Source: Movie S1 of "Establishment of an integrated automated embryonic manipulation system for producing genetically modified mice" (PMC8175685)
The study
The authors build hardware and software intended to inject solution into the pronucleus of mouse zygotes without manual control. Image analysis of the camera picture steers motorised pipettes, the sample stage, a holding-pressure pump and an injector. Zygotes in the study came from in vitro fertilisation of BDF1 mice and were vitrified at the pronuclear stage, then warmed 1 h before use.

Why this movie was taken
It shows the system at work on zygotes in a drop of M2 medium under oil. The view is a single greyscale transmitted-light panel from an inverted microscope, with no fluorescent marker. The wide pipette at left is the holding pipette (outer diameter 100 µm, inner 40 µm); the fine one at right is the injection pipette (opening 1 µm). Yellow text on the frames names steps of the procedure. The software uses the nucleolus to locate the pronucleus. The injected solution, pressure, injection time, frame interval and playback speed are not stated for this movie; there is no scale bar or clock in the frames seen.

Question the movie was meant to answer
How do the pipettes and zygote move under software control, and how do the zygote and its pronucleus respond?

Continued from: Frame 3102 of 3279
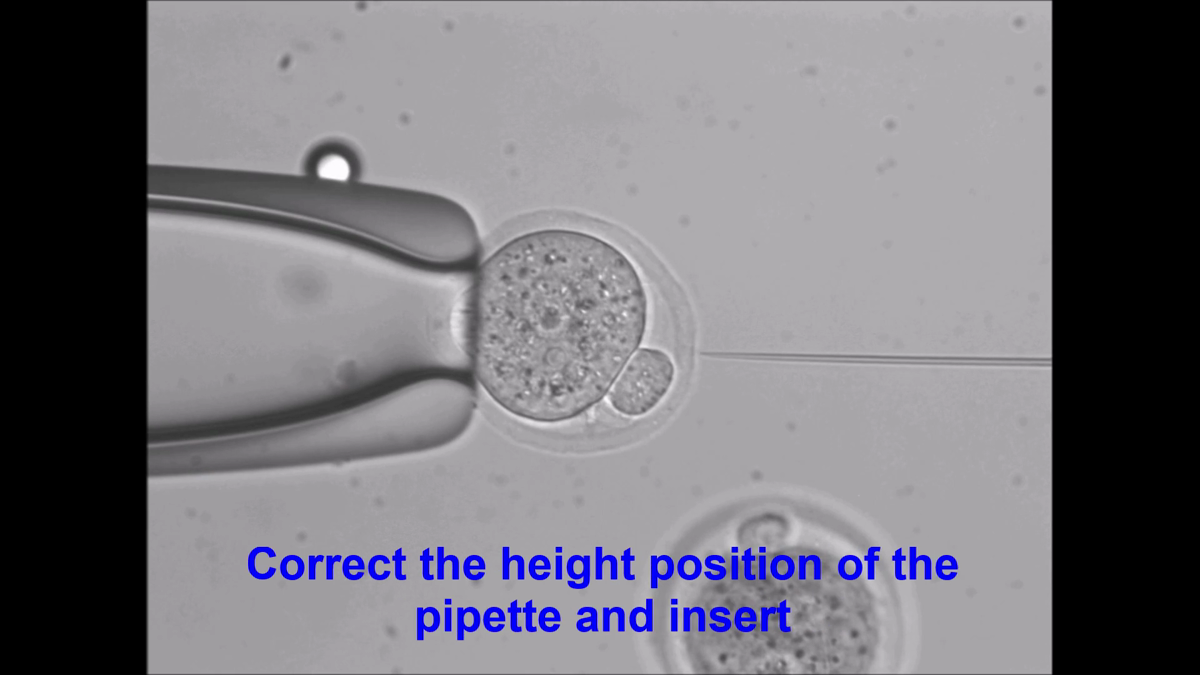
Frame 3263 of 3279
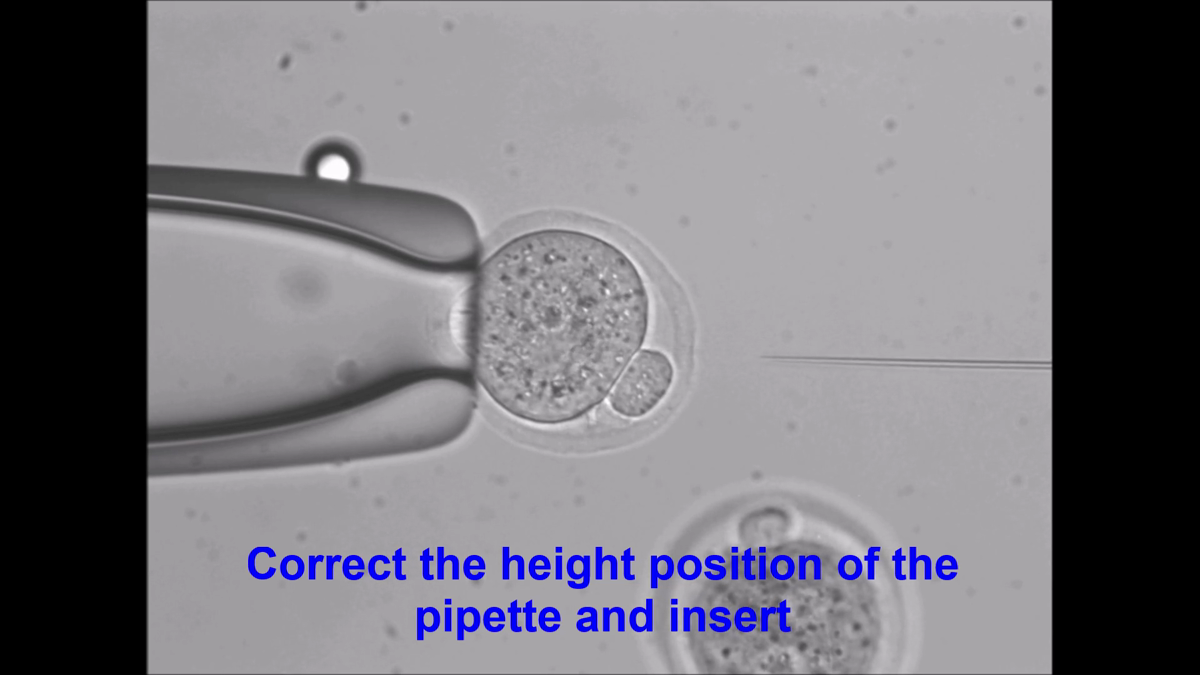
The zygote takes the needle, swells around the injected nucleolus and keeps its shape as the needle withdraws. This is the first zygote's injection shown again, now back at its original pace, so it is not a separate test. Resistance comes first: as the needle pushes in beside the polar body, the zona flattens, and the polar body is briefly squeezed toward the holding pipette. Both then spring back while the needle stays in, as expected if an elastic shell yields and is penetrated.

A deeper thrust pushes and flattens the lower nucleolus while the central one stays put, which suggests that the tip pressed on its pronucleus. With the needle then still, granules spread outward from this site, a smooth area opens and the nucleolus drifts toward the needle side; withdrawal carries it farther toward the polar body. The spread recedes by about half but does not vanish. Injected fluid expanding the pronucleus explains this best, because displacement alone would not push granules outward on all sides. A complete envelope is not visible, so some fluid may lie in the cytoplasm.

After withdrawal there is no visible leak, collapse or trailing strand, and the polar body looks intact. Later survival remains unknown.

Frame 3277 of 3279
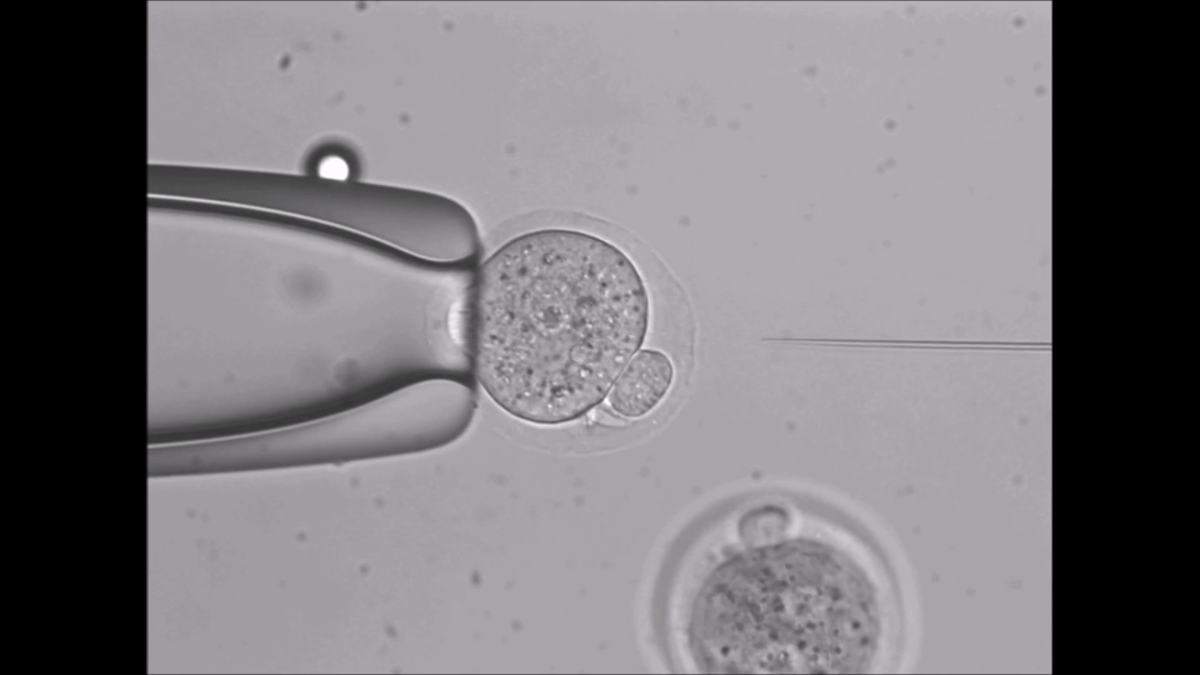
The injected zygote ends the movie intact, with its lower nucleolus still present but no longer where it began. It returns as a distinct ring near the polar body, while the zona's borders become thinner and crisper and the granules hold their places, so this last change is a refocus and not a turn. At the focus where the nucleolus was first seen, it now lies about 9 µm nearer the needle side, whereas the central one has stayed. The nucleolus has therefore been moved, but neither dispersed nor expelled.

The cytoplasm it left, below the central nucleolus, is smoother and poorer in granules than before injection, as nucleoplasm would be, and surrounding granules remain pushed slightly outward. Refocusing cannot explain this, because the same difference appears at both depths. It supports a pronucleus enlarged by injected fluid, with its nucleolus lying to one side, though no complete envelope can be traced.

The egg stays round, the polar body keeps its smooth outline and the zona bulge persists under suction, while the needle shifts sideways outside the zona. The membrane has held or resealed so far, but the clip ends here, so later lysis or failure to cleave cannot be excluded.

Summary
Each mouse zygote combines an elastic zona, a compliant membrane and cortex, and pronuclei whose nucleoli guide the needle. Suction holds the zona while the egg can be turned and pierced. Only frame numbers are available as times; sizes are scaled from the 40 µm pipette mouth.

The first zygote is held and entered by 526. The needle flattens the zona, squeezes the polar body and pushes one nucleolus aside (near 469). Granules then spread outward from that site, peaking near 523, and a smooth area opens. The egg is intact at 631 and released by 792. A second zygote is swept off and regained before holding (953), then turned twice (to 1107, then 1240) until a clear sphere, probably a nucleolus, comes into focus. Zona and egg surface dent and recover in turn near 1303 to 1357, and granules again spread outward, peaking near 1399. A slight corner left at the entry site lasts until release, near 1561.

Frames 1779 to 2479 repeat this second cell, and those from 2626 repeat the first. The picture is frozen, then slowed eightfold to about 3109, and afterward runs at its original pace.

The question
The movie answers much of this. It clearly shows zygotes being held, turned, entered, withdrawn from and released, with captions linking these steps to nucleolus detection (526, 631, 792, 1107, 1240, 1464, 1653). Automatic control itself rests on the captions. The zona and egg deform and recover without visible lysis, but there are only two injections, each shown twice.

In both eggs granules move outward around the target by about 0.7 µm while the needle is held still, so fluid probably entered near it. In the first, a smooth area opens and one nucleolus is displaced, which supports a swollen pronucleus. In the second no such area opens, so pronuclear delivery is less certain. No complete envelope is visible in either, and later survival and cleavage are not shown.

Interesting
1. The first egg's lower nucleolus moves about 9 µm, roughly an eighth of the egg's diameter, toward the needle side. It is pushed the other way by the thrust, drifts back past its start during injection, and moves again at withdrawal. Injected fluid, clinging to the needle or shift of the whole pronucleus could explain this. The shift is clear, its cause uncertain. Labelled envelope and chromatin, with fluorescent dextran in the injectate, would separate these.

2. The outward spread falls by about half in both eggs, beginning before withdrawal. Elastic recoil, back-flow into the needle or leakage along the shaft are all possible. I am fairly sure of the change, unsure of its cause. Fluorescent dextran would show whether fluid escapes or only redistributes.

3. The second egg dents far more deeply than the first, and its entry corner persists until release. Cortical tension or membrane strength may differ between zygotes, perhaps after vitrification, though needle path and sharpness could matter. Micropipette aspiration of fresh and warmed eggs, followed by matched injections with actin imaged, would test it.

